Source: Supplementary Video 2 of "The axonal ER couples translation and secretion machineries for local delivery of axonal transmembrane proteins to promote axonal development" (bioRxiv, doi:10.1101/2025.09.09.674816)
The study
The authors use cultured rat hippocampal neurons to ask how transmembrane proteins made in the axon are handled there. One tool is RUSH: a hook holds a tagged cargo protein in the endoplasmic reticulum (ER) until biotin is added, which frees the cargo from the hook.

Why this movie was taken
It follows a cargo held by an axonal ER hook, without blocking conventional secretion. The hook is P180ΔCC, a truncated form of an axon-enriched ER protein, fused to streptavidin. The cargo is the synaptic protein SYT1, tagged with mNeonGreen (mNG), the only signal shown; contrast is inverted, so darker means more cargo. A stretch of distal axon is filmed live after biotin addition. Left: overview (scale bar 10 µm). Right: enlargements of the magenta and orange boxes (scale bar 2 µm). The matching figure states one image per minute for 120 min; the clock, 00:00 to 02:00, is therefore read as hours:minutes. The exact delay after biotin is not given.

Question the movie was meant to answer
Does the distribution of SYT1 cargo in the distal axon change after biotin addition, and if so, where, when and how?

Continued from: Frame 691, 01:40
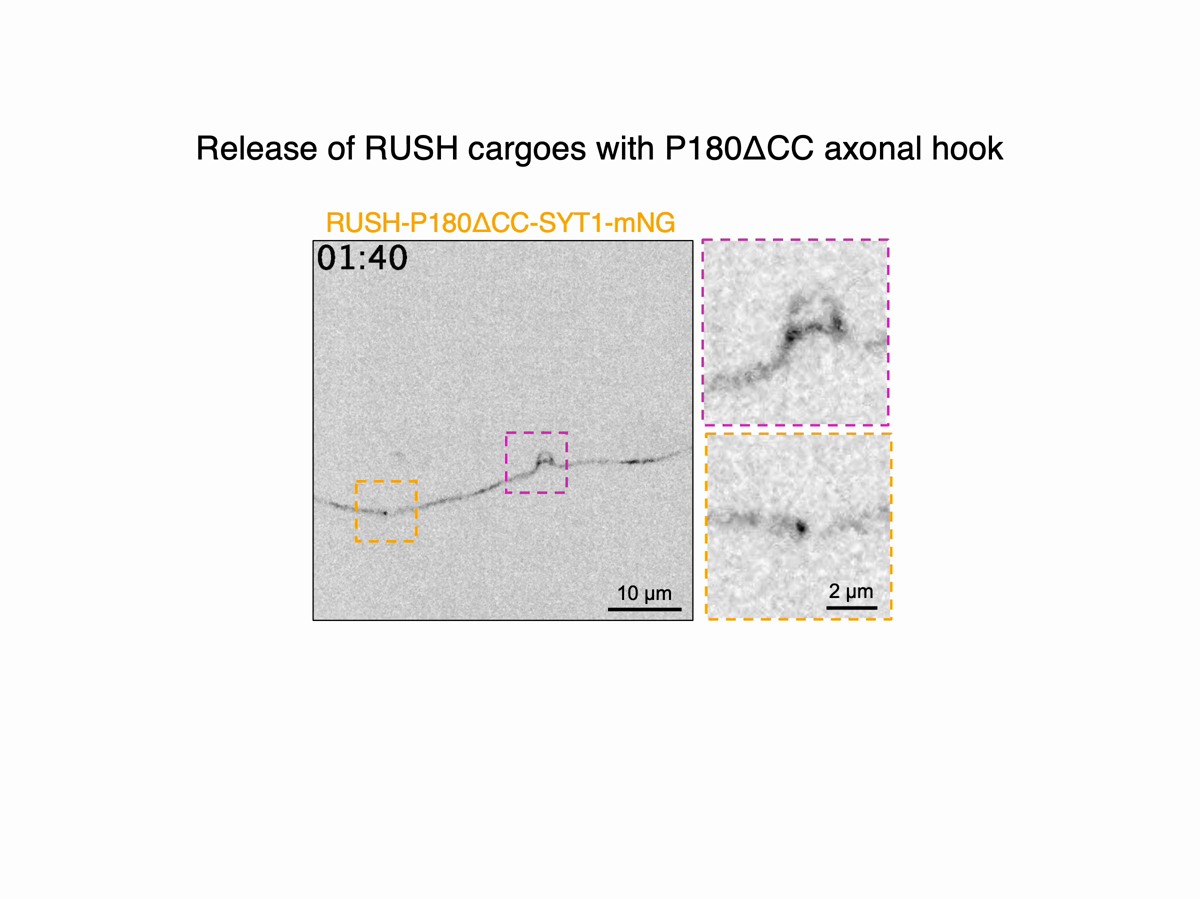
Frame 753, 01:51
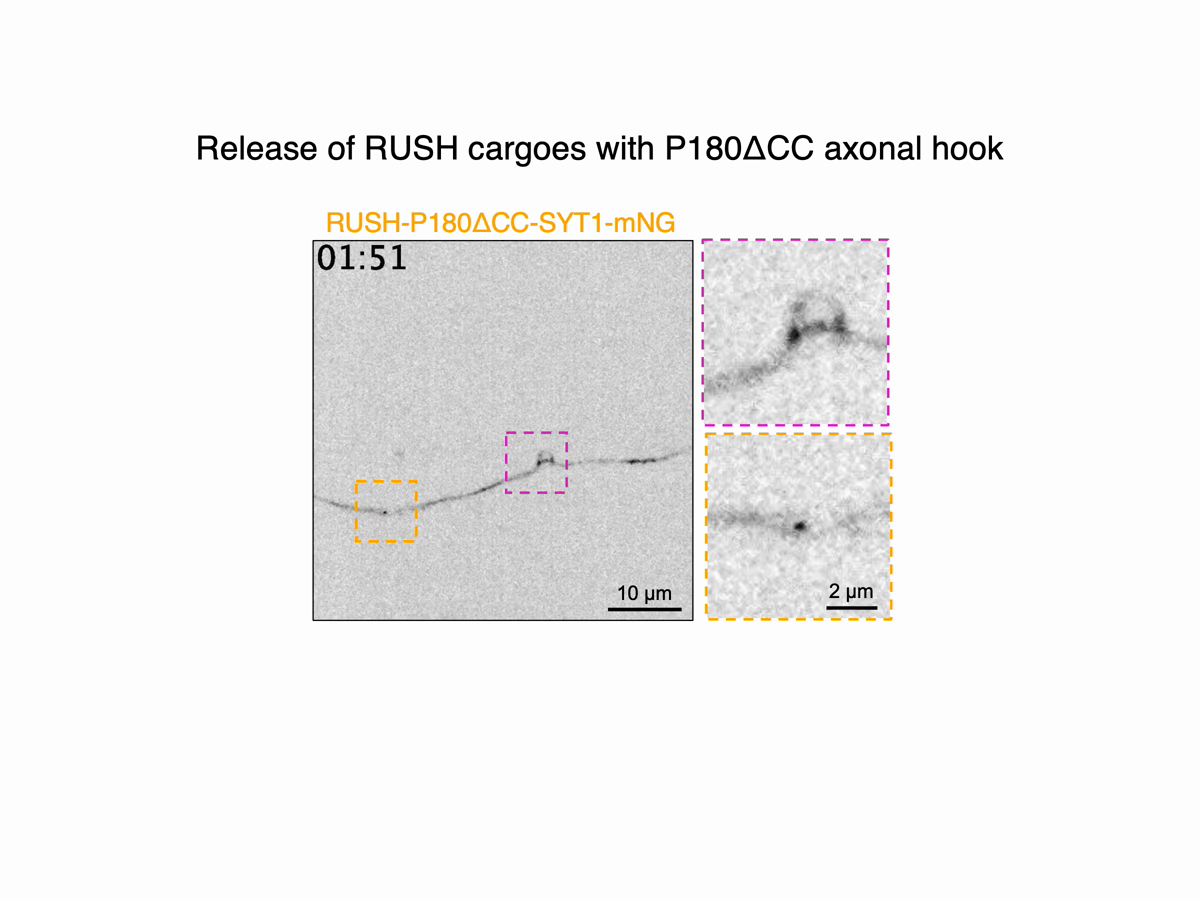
The axonal ER gains SYT1 at a few fixed places over these 11 minutes while staying connected. The largest gain is in the elongated stretch beyond the loop, a few micrometres long, whose signal has risen by over 50% since about 01:15. Bleaching cannot produce a rise, and the flanking axon stays faint, so cargo is probably moving into this stretch along the ER or in carriers too small to resolve. A varicosity rich in ER or organelles would fit.

At the loop, the basal corner facing the incoming axon is the densest spot at 01:44-01:46 and at 01:51, but its slow rise now levels off. The arch has not drained: it goes from ragged to a thin, rounded ring, and the link to the axon beyond is traceable again. The clumping suspected at 01:39 therefore did not become another fragmentation episode. Overlapping tubules at a junction could explain the dense corner, as could a small exit site or a parked organelle.

At the bend, the punctum has held its place for about an hour and is now modestly denser than around 01:25, with only weak signal just beyond it. SYT1 accumulation remains confined to a few sites, while the rest of the axon keeps its ER-like distribution.

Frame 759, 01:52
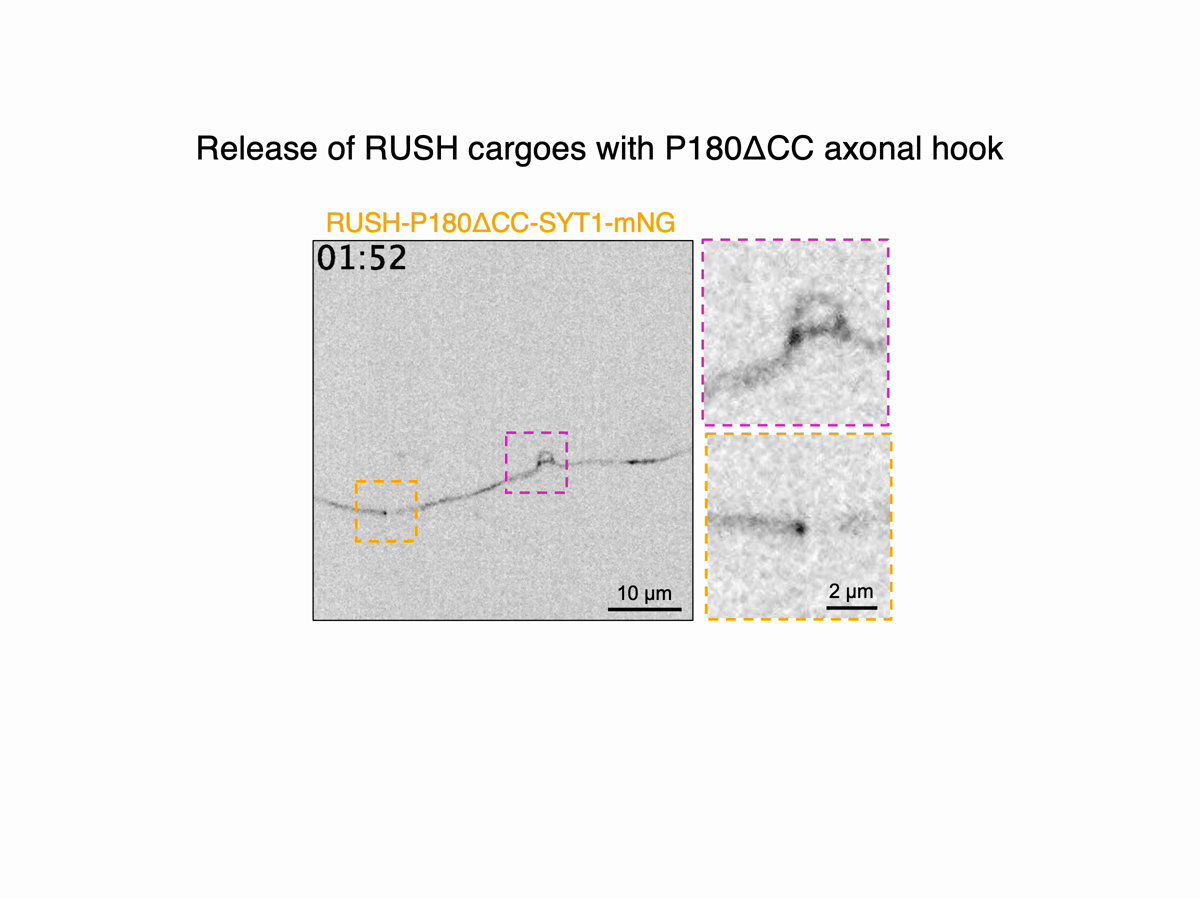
The axonal ER does not clearly redistribute SYT1 over this single minute. At the loop, the basal corner facing the incoming axon is still the densest spot but softens slightly, while the base strand, arch and link to the axon beyond all remain traceable. A junction holding somewhat more cargo within a connected network still fits, and there is no sign of cargo being exported from it.

At the bend, the punctum has now held its place for about an hour. It now looks like the end of a filled segment: the line on one side runs straight into it, while a gap of roughly 1 µm with almost no signal lies on the other. Cargo could be collecting where an ER tubule ends or narrows, which would explain a fixed spot without export; an exit site or organelle parked beside the tubule would look the same. Because signal beyond the punctum has flickered before, the gap does not establish a lasting ER break.

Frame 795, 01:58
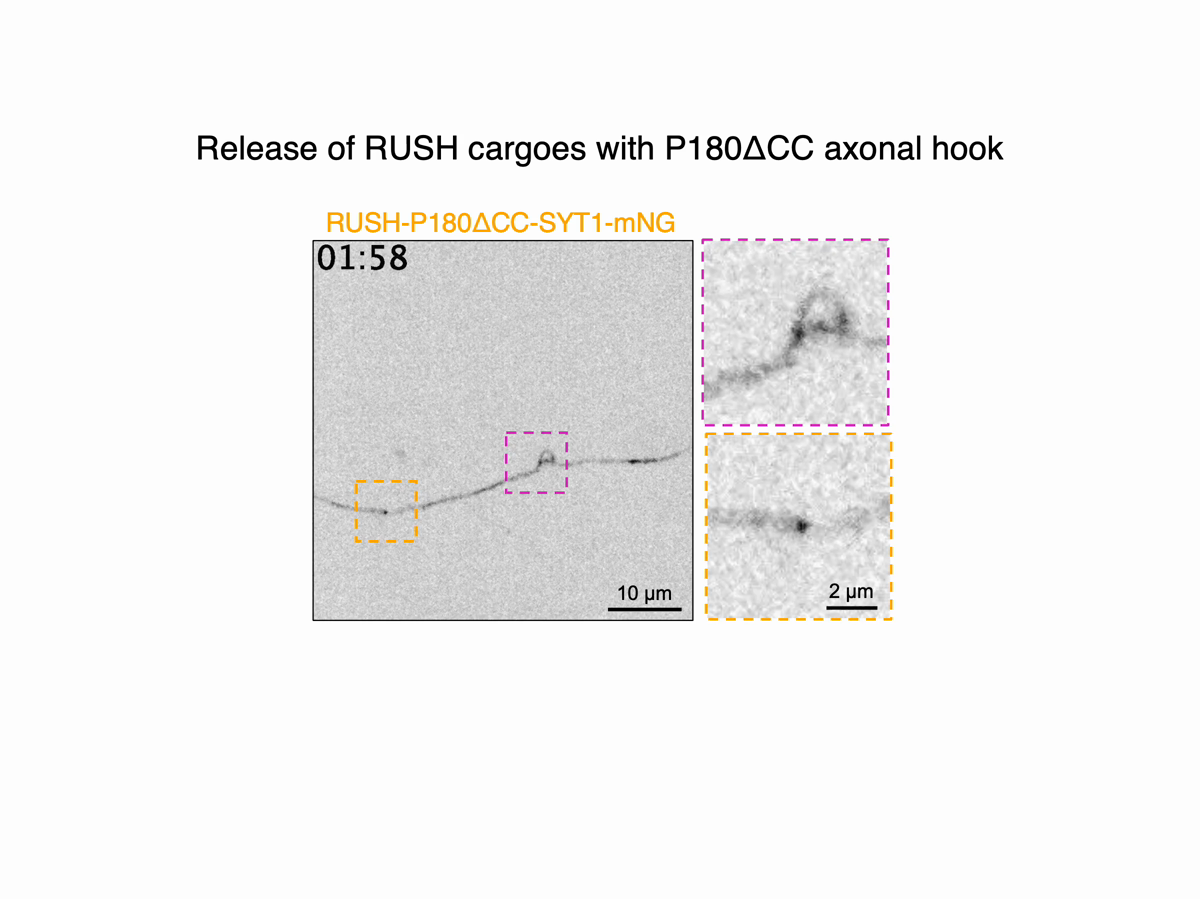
The axonal ER still holds SYT1 in a mostly continuous line as the recording nears its end, and the bend now looks less like a broken tubule. The nearly empty gap beyond the punctum at 01:52 partly fills in, and by 01:58 a faint, patchy line can be followed past it. This weakens my suggestion that cargo collects at a tubule end; a local narrowing, or an exit site or organelle sitting on or beside a thin ER tubule, fits better. The punctum itself has stayed in place for more than 65 minutes and does not lose density as the line reappears, so the returning signal need not be cargo leaving it.

At the loop, the arch rounds up while staying attached, with no isolated spots, and the basal corner remains the densest point. The elongated dense stretch beyond the loop keeps the cargo it gained over the previous half hour, now without clear further growth. Nearly two hours in, visible accumulation is confined to these few places. That is consistent with little bulk export from the axonal ER, though neither cargo unhooking nor its compartment is measured here.

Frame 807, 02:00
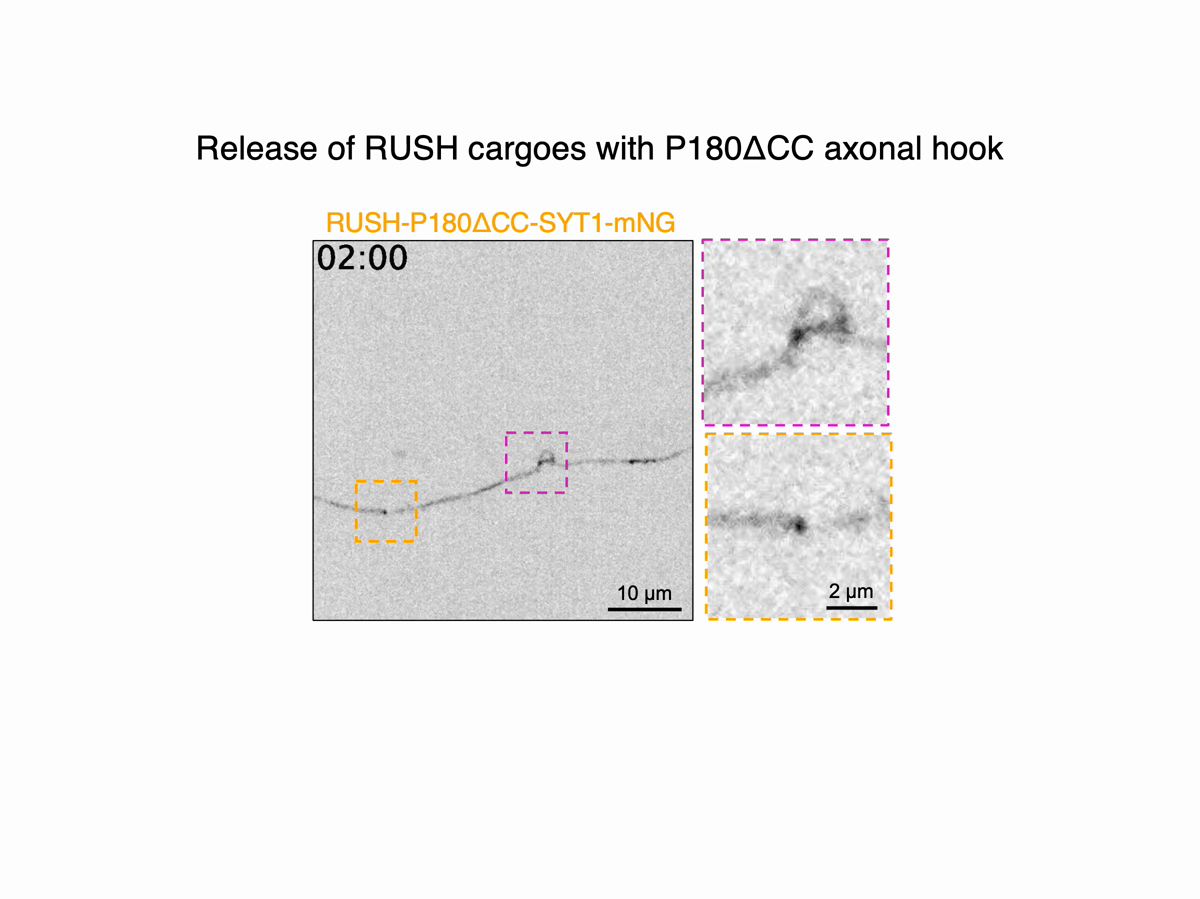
The axonal ER ends the recording still holding most visible SYT1 in a continuous line, with no clear redistribution over these two minutes. At the loop, the base strand and the corner facing the incoming axon stay dense while the thin arch remains attached. The bend's punctum has now held its place for about 70 minutes, and the faint signal beyond it is interrupted again, within its usual flicker.

Over the two hours, then, SYT1 changes late and in two ways. From about 00:47 to 01:09 spots form along some 40 µm of axon and nearly all dissolve back into the line, leaving the punctum at the bend. From about 01:10-01:20 onward cargo then builds up slowly at the loop's base and in the elongated stretch beyond it, while other parts of the axon stay much fainter than at the start. Much of the cargo probably remains in the axonal ER, with at most sparse local export. Incomplete unhooking could look the same, and telling them apart would need ER and exit-site markers plus a release control.

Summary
The axonal ER is known from other work as a continuous set of thin tubules. Here the P180ΔCC hook holds SYT1 in it until biotin competes for streptavidin. Freed SYT1 could then spread along tubules, gather at exit sites or leave in carriers.

From 00:00 to about 00:43 SYT1 keeps a nearly continuous, ER-like line. It thins unevenly, by about a quarter to a third on some stretches by 00:33 but little in the loop, while the loop and shallow bend change shape. At the bend a spot is recognisable at 00:47 and stands out by 00:50; it stays in nearly the same place until 02:00. Clustering then spreads: spots and beads appear between bend and loop and at the loop at 00:52-00:55, and in a stretch some 13 µm beyond the loop at about 00:58. The loop's arch almost disappears at 00:55-01:01. All spots but the bend's dissolve by about 01:09 and the network returns. Later, from about 01:10, cargo slowly becomes denser at the loop's base, levelling off near 01:40, with the arch still attached. The elongated stretch beyond the loop gains over 50% between about 01:15 and 01:50. Elsewhere the line persists but is fainter than at the start, through bleaching, cargo loss or redistribution.

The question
Yes, the distribution changes, but late and incompletely. SYT1 goes from a smooth line (00:00, 00:33) through a mostly reversible episode of spots along about 40 µm of axon (00:47-01:09) to a line with a few dense sites: a lasting punctum at the bend (clear at 00:52, 01:09, 01:40 and 02:00), a denser loop base (01:25, 01:40, 02:00) and a denser stretch beyond the loop (01:40, 02:00).

The movie answers where and when clearly for this one axon, but how only partly. In a soma filmed in the same study, RUSH-SYT1 gathers in Golgi-like patches at about 18-21 minutes on that movie's clock, so nothing comparable in speed happens here. In a severed axon from the same study, cargo on this hook also stays largely line-like, with local dense patches. Local gathering at exit sites or post-ER organelles is plausible for the lasting sites; ER remodelling fits the reversible spots better. Without a no-biotin control or compartment markers, neither dependence on biotin nor departure from the ER is shown.

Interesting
1. The bend flattens as its punctum appears: its trough goes from about 0.9 to 0.6 µm deep around 00:47-00:50 and stays shallow. The punctum could mark a site where ER is tethered or a tubule is remodelled. The coincidence is visible, but a causal link is a guess. Imaging an ER marker, microtubules and SEC31 or another exit-site marker together would test it.

2. Spots form at many fixed sites, starting at the bend and reaching the loop about six and the stretch beyond it about twelve minutes later, and nearly all vanish within about 20 minutes. This could be reversible ER fragmentation, which glutamate-receptor activation causes in hippocampal dendrites (PMC2668765), or neurite beading. I am confident of the reversal and of the number of sites, but not of the cause or of a true travelling wave. Calcium imaging, a luminal ER marker with photobleaching and a membrane dye would separate these.

3. The stretch beyond the loop is already somewhat dense at 00:00, fades with the rest until about 01:15, then darkens while the line between it and the loop stays faint. A rise cannot be bleaching, so cargo probably collects there, perhaps in a varicosity rich in ER or organelles; I am confident of the rise, not of its route. Presynaptic, endolysosomal and exit-site markers, plus no-biotin axons, would test this.

